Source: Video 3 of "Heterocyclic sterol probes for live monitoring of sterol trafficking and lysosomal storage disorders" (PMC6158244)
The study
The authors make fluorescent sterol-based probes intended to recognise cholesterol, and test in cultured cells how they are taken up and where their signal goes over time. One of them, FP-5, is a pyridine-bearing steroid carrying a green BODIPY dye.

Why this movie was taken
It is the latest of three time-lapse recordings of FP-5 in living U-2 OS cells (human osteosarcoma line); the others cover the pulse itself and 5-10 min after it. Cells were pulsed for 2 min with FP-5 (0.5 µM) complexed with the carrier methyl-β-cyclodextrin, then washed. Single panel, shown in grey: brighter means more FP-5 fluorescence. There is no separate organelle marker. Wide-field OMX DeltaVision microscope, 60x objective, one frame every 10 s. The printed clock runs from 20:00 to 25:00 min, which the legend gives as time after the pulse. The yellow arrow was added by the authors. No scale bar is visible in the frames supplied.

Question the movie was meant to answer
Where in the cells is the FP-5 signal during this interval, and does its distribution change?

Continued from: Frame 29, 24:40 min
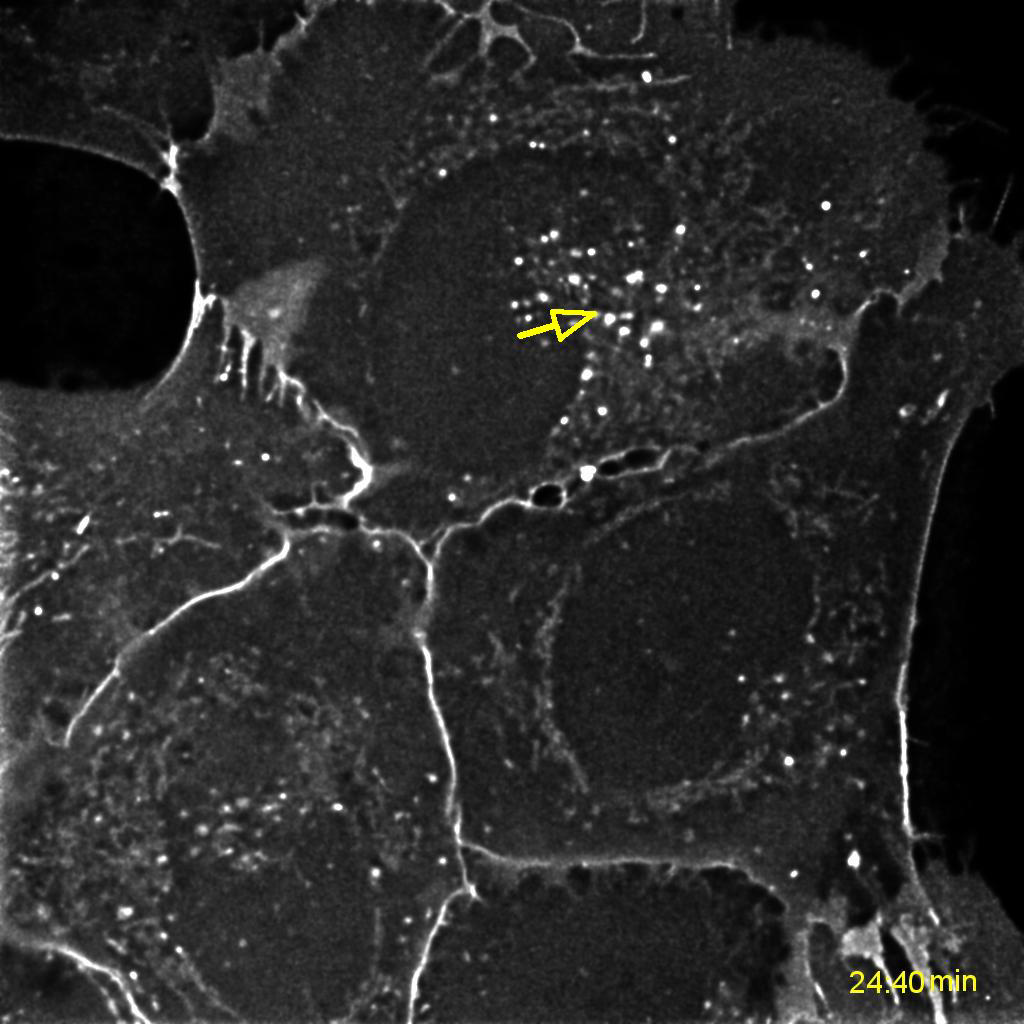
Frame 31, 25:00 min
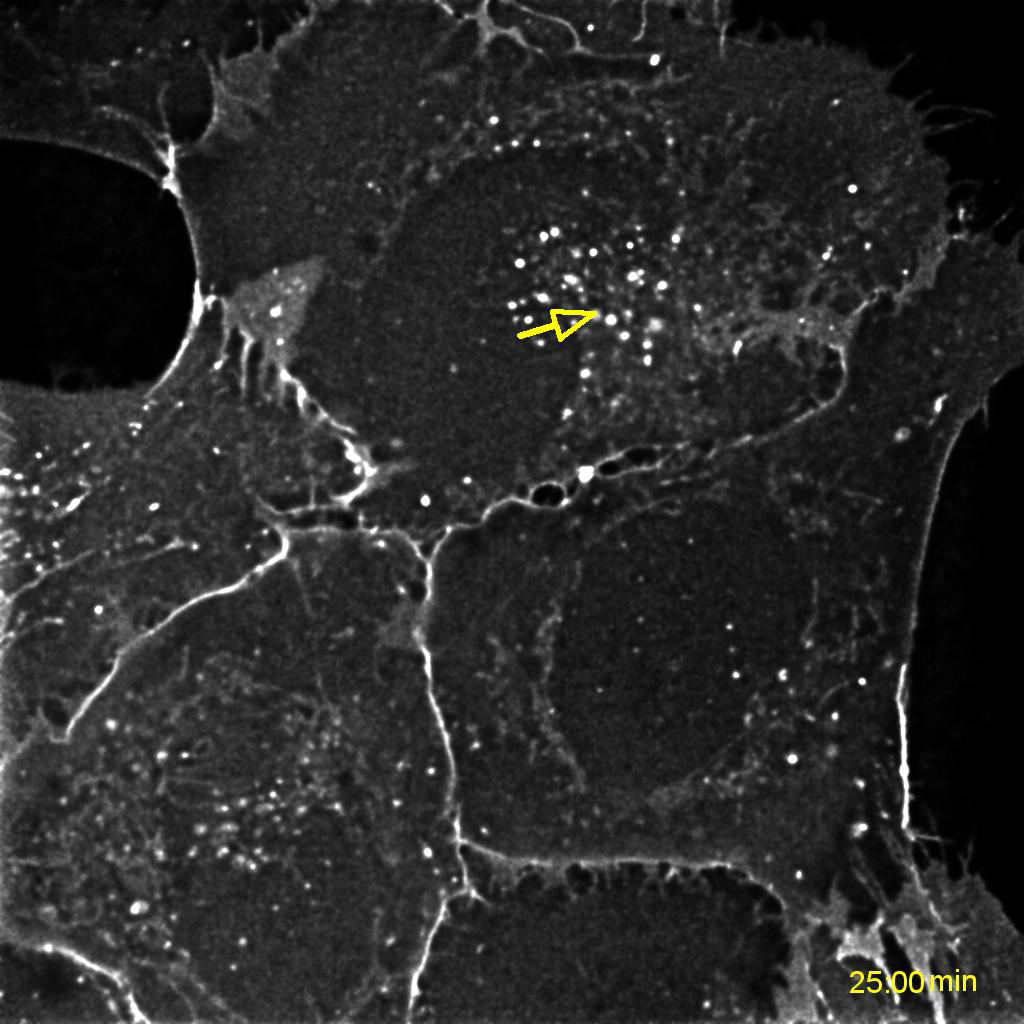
The upper cell ends the recording still carrying FP-5-rich bodies outward while holding its central pool in place. Its isolated bright punctum advances again toward the free edge in both 10 s steps, supporting my reading of one vesicle under motor transport, and another near the upper margin also moves outward. The arrowed cluster largely keeps its pattern.

In the left-hand neighbour, the large body that entered the grey overlapping margin stays put there, so its outward run has ended, perhaps by docking. The wavy thread loses its side branch and straightens, ending near a punctum, as a remodelling endosomal tubule might. The curved border turns lumpy again, without clear release.

The lower-left cluster sharpens while threads around the lower-right nucleus fade, which supports focus as the reason for the dimming at 24:40.

Across these five minutes, the cells keep FP-5 in the plasma membrane and mobile internal compartments, with no clear net shift. Cell borders and the grey cell areas dim together by about 12%, and the arrowed cluster by a similar amount, as bleaching would produce; a transfer from surface to interior should have parted them. This would fit balanced exchange or slow transfer; the movie cannot separate these or identify the organelles.

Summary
Mammalian cells keep much of their cholesterol in the plasma membrane and exchange it with internal organelles through vesicles and transfer proteins. From 20:00 to 25:00, these U-2 OS cells held FP-5 in both places: at cell borders and filopodia, and in internal puncta, with fainter threads and rings around dim nuclei. The upper cell kept its arrowed juxtanuclear cluster largely in place, while puncta farther out changed position between 10 s frames, probably through microtubule-based transport. In the left-hand neighbour, bright material gathered at the curved border by 21:20, separate bodies appeared just inside it at 22:20 and spread inward by 22:40. They paused around 23:20. The largest then appeared to travel back out, reaching finger-like folds of the same border by 23:40-23:50 and the grey overlapping margin beyond by 24:10-24:20, where it stopped; the smaller ones scattered. Threads in that cell also bent and straightened. From 24:10 to 25:00, a punctum in the upper cell stepped toward the free edge. Overlapping cell margins thinned and opened gaps. Organelles moved throughout, but the probe's overall distribution changed little.

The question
The movie answers this partly. FP-5 is in the plasma membrane and in internal puncta, clustered near the nucleus and scattered farther out, as 20:00, 22:40 and 25:00 all show. Its broad distribution does not clearly change, although individual carriers move, most visibly in the left-hand neighbour (22:20-24:20). Borders and grey cell areas dim in step, by about 12%, and the arrowed cluster by about 16%. This fits bleaching better than transfer inward, but the brightest borders and puncta are saturated and focus varies, so a small shift, or some loss to the medium, cannot be excluded. The authors call the arrowed puncta endo/lysosomes. This movie has no marker to confirm that, but later work with the same probe found it in ER and mitochondria early, in lysosomes after an hour or more and in lipid droplets only at 24-48 h (PMC9012876), so droplets are unlikely here. Initial uptake precedes this movie, and FP-5 signal alone does not report where native cholesterol is.

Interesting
1. The upper cell's puncta behave as a confined central pool and a mobile outer pool. About 70% of the arrowed puncta have a punctum in essentially the same place 10 s later, against about 30-40% or fewer farther out. They could be different organelles, or one kind tethered near the nucleus, as ER contacts do to endolysosomes in U-2 OS cells (PMC8316374). I am confident of the difference in motion, not its cause. Faster imaging with Rab11 and LAMP1 markers would test it, with nocodazole added only after loading, since earlier treatment keeps the probe in ER and mitochondria (PMC9012876).

2. The left-hand neighbour's border bodies could be newly formed endocytic carriers, or endosomes that dock, leave and return. The apparent outward trip of the largest body favours the second. Confidence is moderate, because 10 s gaps prevent continuous tracking. Faster volumetric imaging with a surface-applied membrane dye, acute dynamin inhibition after loading and Rab11 and LAMP1 markers could distinguish them. Marking the two cells differently would show whether the body stayed in its own cell.

3. The border between the upper and lower-right cells keeps dark, rounded openings from 20:00 to 25:00. The lower-right cell's border with the cell below is already scalloped at one end at 20:00 and more widely by 24:00-25:00, and the opening where the left-hand, upper and lower-left cells meet draws out into a slit. These may be intercellular gaps opened by retraction, or FP-5-poor vacuoles. Similar openings, rimmed with probe, appear within 20-40 s of the pulse in the authors' first recording, of other cells, which favours gaps lined by surface membrane. I am confident they exist, less so of their nature. Extracellular fluid dye, washed out to reveal any internalised dye, plus z-stacks and a cadherin marker would tell.

